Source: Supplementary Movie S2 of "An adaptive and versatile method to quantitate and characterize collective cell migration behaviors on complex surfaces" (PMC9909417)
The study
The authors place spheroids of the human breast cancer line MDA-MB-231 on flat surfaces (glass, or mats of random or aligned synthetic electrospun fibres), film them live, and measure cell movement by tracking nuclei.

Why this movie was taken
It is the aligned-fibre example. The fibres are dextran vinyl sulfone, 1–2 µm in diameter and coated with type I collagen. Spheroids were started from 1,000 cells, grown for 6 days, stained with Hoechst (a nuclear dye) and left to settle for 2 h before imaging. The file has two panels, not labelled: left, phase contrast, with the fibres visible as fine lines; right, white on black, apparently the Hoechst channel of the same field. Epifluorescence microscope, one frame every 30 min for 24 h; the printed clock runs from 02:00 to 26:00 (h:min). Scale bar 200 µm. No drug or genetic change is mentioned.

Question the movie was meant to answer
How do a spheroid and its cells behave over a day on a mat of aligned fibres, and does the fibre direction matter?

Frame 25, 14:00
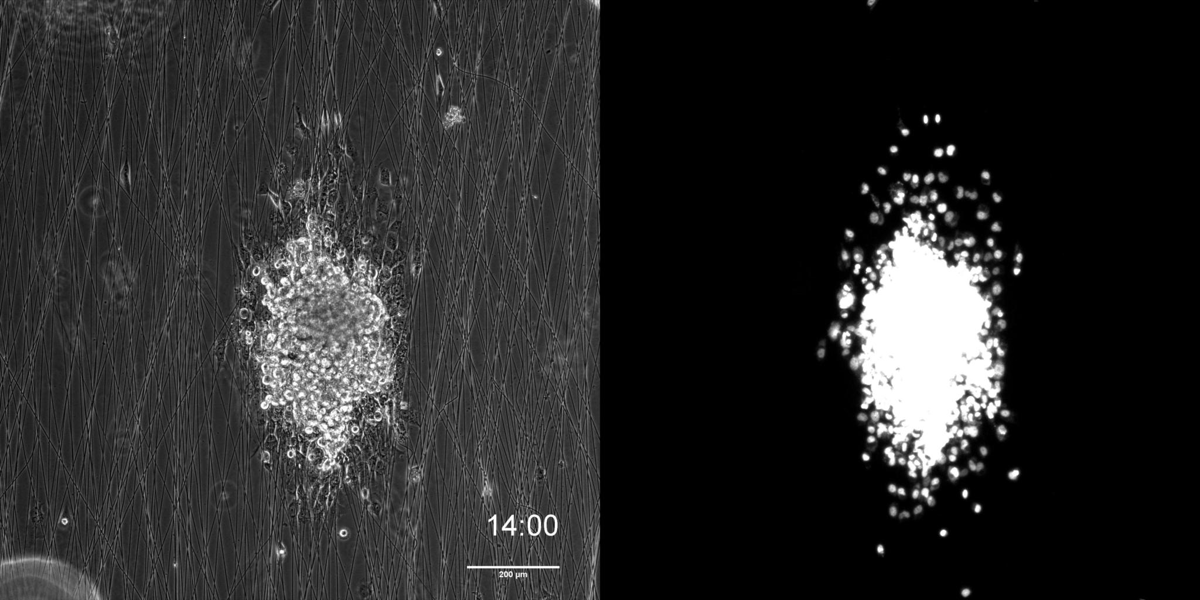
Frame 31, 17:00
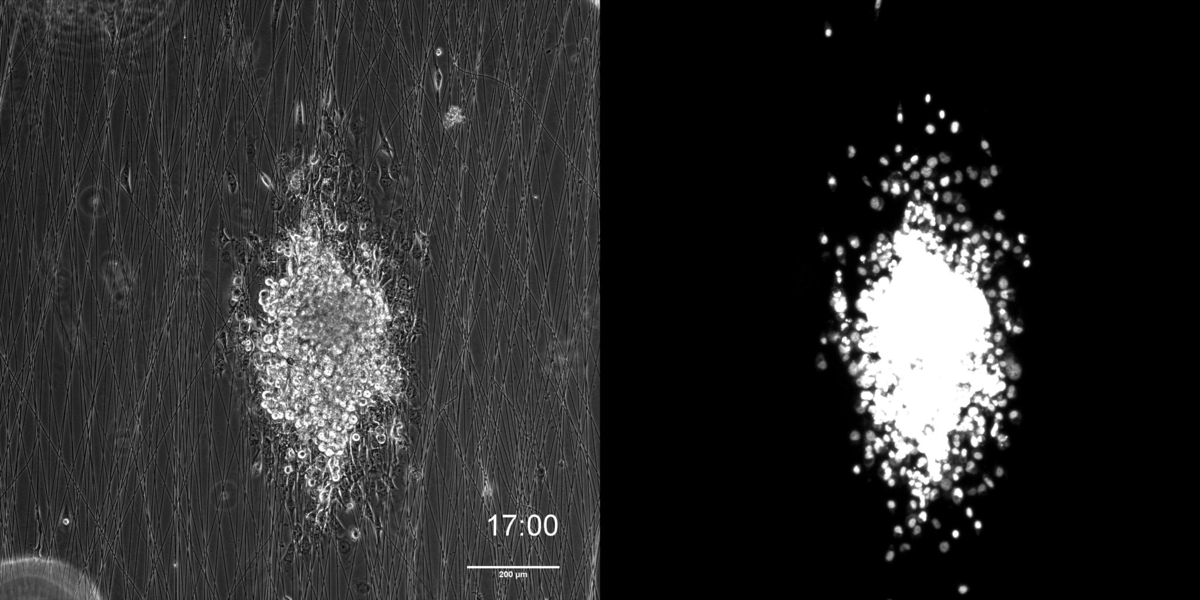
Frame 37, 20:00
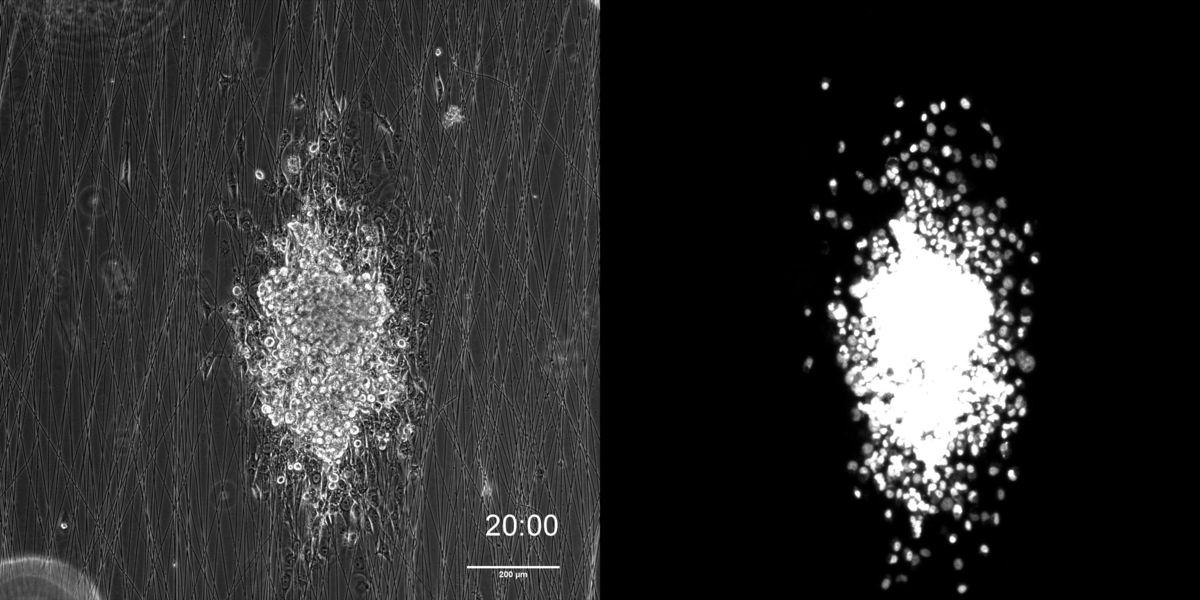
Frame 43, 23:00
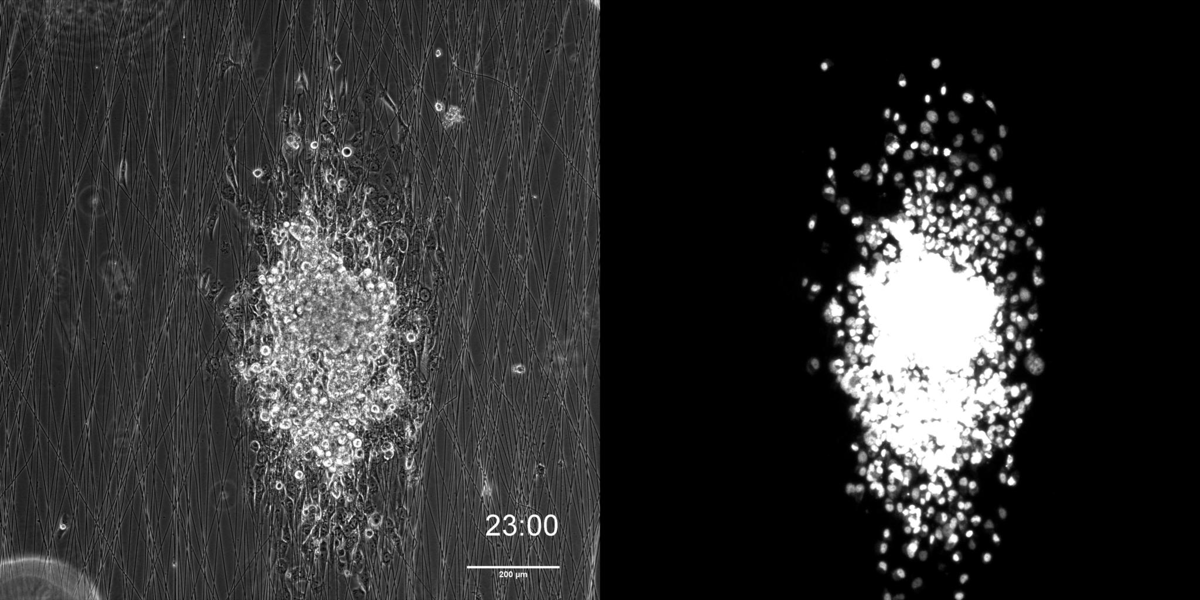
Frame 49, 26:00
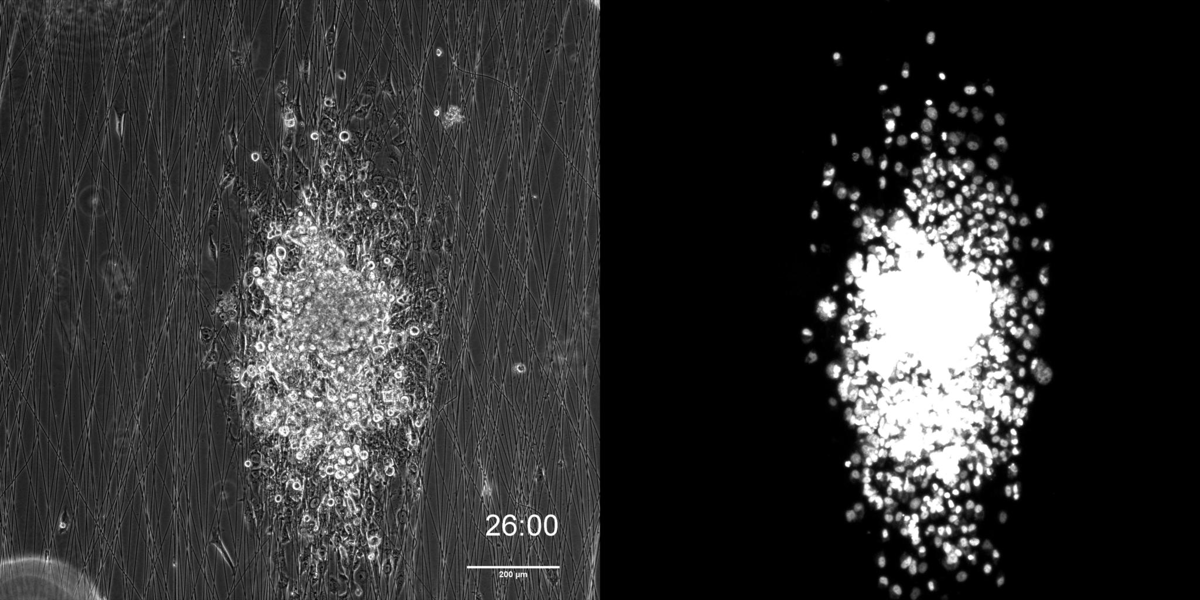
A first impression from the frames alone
The core opens from one fixed internal spot, a focal crack rather than even loosening. Seen: the first dark gap in the saturated nuclear mass is one small hole at about 16:00. It becomes a branched fissure by about 17:00-21:30 and stays within roughly 15 µm of the same place while the nuclei beyond it separate. From then on the core is split across the fibre axis into a dense half and an open half. Inference: the weakly cohesive mass may be tearing where outward traction from the two poles balances, or where a flattened sheet joins a thick remnant. Alternatives are a small void or necrotic pocket exposed by thinning, or a local drop in cell height that merely brings the signal below saturation. The notes report uneven opening but not that it starts at one site and stays there.

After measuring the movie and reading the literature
Deep core of cell clump opens locally
As one ball of breast cancer cells spreads along aligned fibres, its deep centre first opens at a single small spot that drifts with the cells, after shallower gaps near its sides, but whether the tissue tears there or just thins is untested.

Tests that could not be run come first. No depth images, force map, death dye or second aligned-fibre spheroid exists, so tearing cannot be told from thinning, and N is one aligned spheroid.

The reader saw a dark hole open at one fixed spot inside the core, then branch, leaving a dense and an open half. Two parts fail. It is not the first gap in the mass: longer-lasting gaps nearer the flanks begin at frames 20-25 at 5 of 5 thresholds. Nor is it fixed: it drifts about 33 um by the end, close to the measured surface flow (y 376, predicted 375).

The core of the observation stands. Deeper than 66 um from the core edge, this spot opens first at 4 of 5 thresholds, at frames 27-29, and the next deep gap comes at frame 40, about 6 h later. At the fifth threshold a brief gap about 33 um away precedes it. Display clipping does not explain it: Movie 3 shows the same spheroid unclipped, where the spot is the deepest of about 20 local dips at frames 29 and 33, and was not among the six deepest at frame 20. The dip is narrow and lies just beyond the bright remnant.

The cause is less clear. Surface stretch at the spot was 0.059 per hour in frames 25-33, about three times its neighbours along the fibres. But similar or higher stretch near y 260-275 left only shallow edge gaps, and the point of zero motion is 60-125 um away, against a tear where the two poles balance. Some flank gaps miss their flow prediction by up to 13 px (29 um), so surface flow is an imperfect guide to the layer holding the gap.

The random-fibre spheroid also has one deep site that opens first, at 5 of 5 thresholds, though beside an old notch. So aligned fibres need not be the cause. A necrotic pocket is less likely: the paper chose spheroids without one, and no dip was visible there at frame 20.

The paper neither reports nor plots the gap. The nearest paper opened describes breast spheroids wetting flat substrates with a cap, foot and film; hole formation is known in monolayers. What remains is a local deep opening in one spheroid.

I favour faster local thinning beyond the remnant (0.6), with rupture possible (0.2). Against my first version, this is neither a broad band nor a boundary fixed in place. Unclipped z-stacks of several spheroids on both mats would decide.

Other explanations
1. Mechanical tear or strain-localised rupture (0.2). For: focal onset, raised stretch, gap moves as material. Against or missing: the flow balance point is 60-125 um away; a random-fibre spheroid, without opposite fibre poles, also has one first deep site; no force, junction or z data, so it cannot be separated from thinning here. The specific 'balance between poles' form is contradicted in the surface flow. 
2. Void, dead cell cluster or cell-poor pocket already present (0.1). Against: no dip at frame 20 (154 against 148-171 around); the paper chose spheroids with no necrotic core. Missing: death dye; a buried pocket could be masked by cells above. A dark object in phase is about 20 px to the left. 
3. Clipping alone (0.03). Against: dip present in the unclipped panel. Clipping does affect apparent start: dimming began by frame 25, before the gap was visible at frame 27-29. 
4. Drift, focus or dye loss (0.02). Fibres static; the dense half between y 320 and 350 stays 167-197 over frames 20-41 while the spot drops to 91. Remaining 0.05: not named.

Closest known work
Nearest: PMC12442610 (opened by passages), breast MCF10.DCIS.com spheroids wetting coated substrates. Same: outward velocity gradient from core to front; cap, foot and precursor film in controls. Differs: no aligned fibres, and no focal inner gap in the passages read. Left as new: an inner site of first deep opening, its timing, and its drift with flow, in one aligned-fibre spheroid. 
PMC5691206 (opened by passages): aggregate feeding a monolayer film at its contact line; no gaps in the passages read. 
PMC13469578 (opened by passages): model of persistent holes in monolayers from local stress, citing MDCK experiments. Same: focal hole formation. Differs: confluent monolayer, not a mound; mechanism untested here. 
PMC4791242 (opened by passages): fibrosarcoma spheroids in 3D collagen, slow core and fast directed edge; no hole passage returned. 
PMC4236463 (search result only): breast cancer cells on aligned nanofibres; not opened. Searches were word-based and several returned unrelated wetting physics, so absence in print is weakly tested.

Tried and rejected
My first reading (gap fixed at the mound's edge, darkest part of a transverse band, one of many equal gaps) was rejected by the column-wise trough and advection tests and the ranking of dips. 'Second central gap came first' held only at threshold 250. First block matching gave no output, repeated in a check. Dark creases in the dense half of Movie 3 (y about 336; 163 against 215 in the max channel at frame 25) could be real or track overlay: not used. Hidden-dip counts in a check are contaminated by overlays. Flow prediction for flank gaps is up to 13 px off (y 386 against 373; 407 against 395), so agreement for the named gap alone is not strong proof that it is carried by the flow. Not possible here: z-stacks, force, death dye, replicate aligned spheroids.

